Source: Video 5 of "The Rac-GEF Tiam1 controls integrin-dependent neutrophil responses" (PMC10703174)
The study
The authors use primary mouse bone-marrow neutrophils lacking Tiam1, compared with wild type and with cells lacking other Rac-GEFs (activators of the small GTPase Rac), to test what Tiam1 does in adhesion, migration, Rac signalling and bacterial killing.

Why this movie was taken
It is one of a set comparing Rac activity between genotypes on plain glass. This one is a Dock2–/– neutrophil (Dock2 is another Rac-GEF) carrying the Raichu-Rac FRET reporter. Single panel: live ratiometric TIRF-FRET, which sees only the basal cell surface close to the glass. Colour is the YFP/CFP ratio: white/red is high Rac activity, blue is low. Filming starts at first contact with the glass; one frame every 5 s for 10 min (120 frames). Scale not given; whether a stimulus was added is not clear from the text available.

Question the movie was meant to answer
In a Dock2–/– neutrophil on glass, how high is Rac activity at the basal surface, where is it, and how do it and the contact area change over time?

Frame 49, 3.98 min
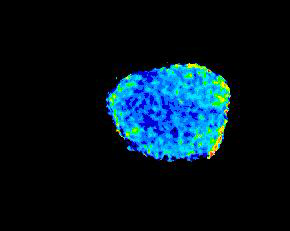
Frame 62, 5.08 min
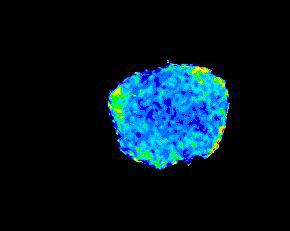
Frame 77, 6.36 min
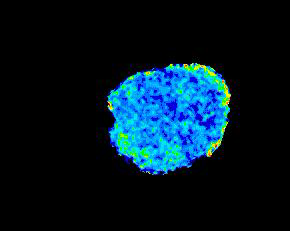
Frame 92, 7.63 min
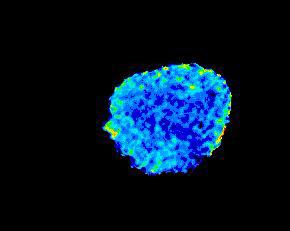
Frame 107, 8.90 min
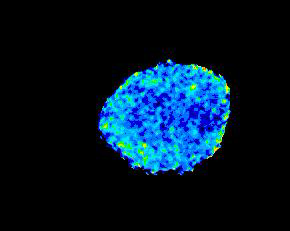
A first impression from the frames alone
A fixed site just outside the margin shows recurrent specks for minutes before the cell edge grows a lasting nub there. Seen: tiny isolated signals appear just beyond this margin at nearly the same place on the glass near 3.64, 3.98, 5.08 and 7.71 min, with a small point at 5.42 min. A low-ratio nub occupies the same spot from about 8.2 min, persists, and broadens into a shoulder by 9.66-10.00 min. The notes do not mention it, and it qualifies their statement that nearly all late growth was at the narrow end and its lower flank. Known: filopodia, tethers and retraction fibres can be intermittently visible in TIRF when only their tips touch glass. Inference: a thin process may repeatedly probe or stay attached to one spot and later guide the edge. Rac is mostly low in the nub, with only a brief high point at its tip (9.07 min), so a Cdc42/formin-type or adhesion-led protrusion is possible. A fixed sticky feature on the glass is the main alternative.

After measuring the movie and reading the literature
A thin process flickers where a bump later grows
At one spot on the edge of one spreading neutrophil, a tiny spike repeatedly appears, loses its visible base so that only its tip shows, and vanishes, and after nearly two empty minutes a small lasting bump grows there; one such pairing could be chance.

Two needed tests come first. Whether the structure is a filopodium, retraction fibre or a process on a sticky spot cannot be tested: there are no raw channels, actin marker or brightfield for this cell. Whether specks foretell the nub was tested and does not pass: on the quiet part of the margin 1 of 2 recurrent speck sites later gained a nub, which chance alone would give about 17% of the time, or 31% if all 4 speck places are counted.

The movie shows the footprint of one Dock2-/- neutrophil on glass. What the first reader saw is real. At x 166-168, y 60-61 nothing is present before contact. First spreading brings the edge to y 61-62, then it slips back to 64-66. From frame 38 a narrow spike grows out; at 44-48 its base fades and only the tip shows; at 57-61 the tip returns, rejoins the cell, stands as a spike to 66 and vanishes. After a trace at 69, frames 70-92 are empty. One pixel lights at 93, and from 95-96 a spike re-forms, stays and widens. Two cited times need correction: at 3.98 min the brighter speck belongs to another site, and 5.42 min is an attached spike.

The simplest reading is an ordinary thin process held near the limit of first spreading. The detached look is partly display: the gap still measures 35-65, below the mask, and the images were smoothed. The nub passes old ground by only about 2-3 px, against 15-26 px of growth on the active flank.

Across the whole margin, speck sites were covered later more often than nearby points (0.64 v 0.31, 17 sites; wild type 0.14 v 0.02, 25 sites), but most Dock2 sites lie on a flank already advancing, and a place that holds a process is expected to score high. Recurrent specks are commoner in the wild-type cell (21 sites v 3), where 3 were later lastingly covered, one of them on fresh glass ahead of an advancing front. The other Dock2 cell gives 0 of 3. With one cell per movie, nothing here can be ascribed to Dock2.

The paper's searched text, Figure 8, Supplementary Figure 10A and the movie legend do not describe this. The kind of event is known: held filopodial contacts induce lamellipodia in macrophages, and lamellipodia overrun filopodial adhesions in fibroblasts. This is an accurate sighting of an ordinary edge event, once in one cell, with cause unproven.

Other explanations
1. Active probing that guides later protrusion, about 8%. For: two clear bouts and two weak events at one point, then the nub; in wild type, one speck at (163,81) appeared ahead of an advancing front on untouched glass and was taken in at frame 112. Against: sister site (116,78) failed, 1.9 min dark gap, chance 17-31%.
2. Fixed sticky or rough spot on the glass, about 15% as the main cause, and compatible with the best explanation. For: position constant over 6 min. Untested: no brightfield of this cell; Video_6 shows a small fixed dark particle beside a Dock2-/- cell.
3. Fluorescent debris: rejected, dark before contact and at 70-92.
4. Compression or camera noise: rejected for both main bouts (peaks to 228, many frames, joined to the cell). The one pixel at 93 would not stand alone.
5. Display mask: real contributor to the detached look; gap 35-65/255 and a two-pixel mean filter in Methods.
6. Cdc42/formin route: untested; the speck is about the size of the filter, so its ratio is unreliable.

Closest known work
Nearest opened: PMC3791455: macrophage filopodia that hold a contact induce a local lamellipodium towards it; those without contact retract within 2 min. Same: thin contact, then broad protrusion. Differs: macrophage line, bacterial target, causal data.
PMC4167701 (opened): fibroblast lamellipodia cycle over and overrun filopodial adhesions. Differs: cell type, integrin marker.
PMC10293741 (opened): same laboratory and assay; Dock2-/- neutrophils on glass have low Rac and fail to polarise; leading-edge protrusions counted. Passages read mention no thin processes or fixed sites.
PMC4589889 and PMC7281675: abstracts only; 'sticky fingers', platelet sensing.
Left as new: only one sighting of this sequence in a Dock2-/- neutrophil; no new mechanism.

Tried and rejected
Debris: rejected. Repeated frames: none below the low-difference cut. Drift: the right margin and the speck stay put. Noise: rejected for both main bouts.
Whole-margin control (0.73 v 0.23): discarded as biased by the growing flank; local control used; then the quiet-margin chance estimate, which came out against guidance (17-31%).
Strict coverage at the speck centre scores this very site as not lastingly covered (longest run 5 frames) because the nub top ends at y 60-61; the column trace shows persistence from 96. The test undercounts, so 3 of 21 in wild type may also be low.
My earlier statement that all wild-type specks lie on previously covered glass holds only for the 25 sites and loose 3x3 test of; (163,81) is an exception.
Video_3 sites: not used as evidence.
No match between the Video_6 brightfield cell and this cell was established.

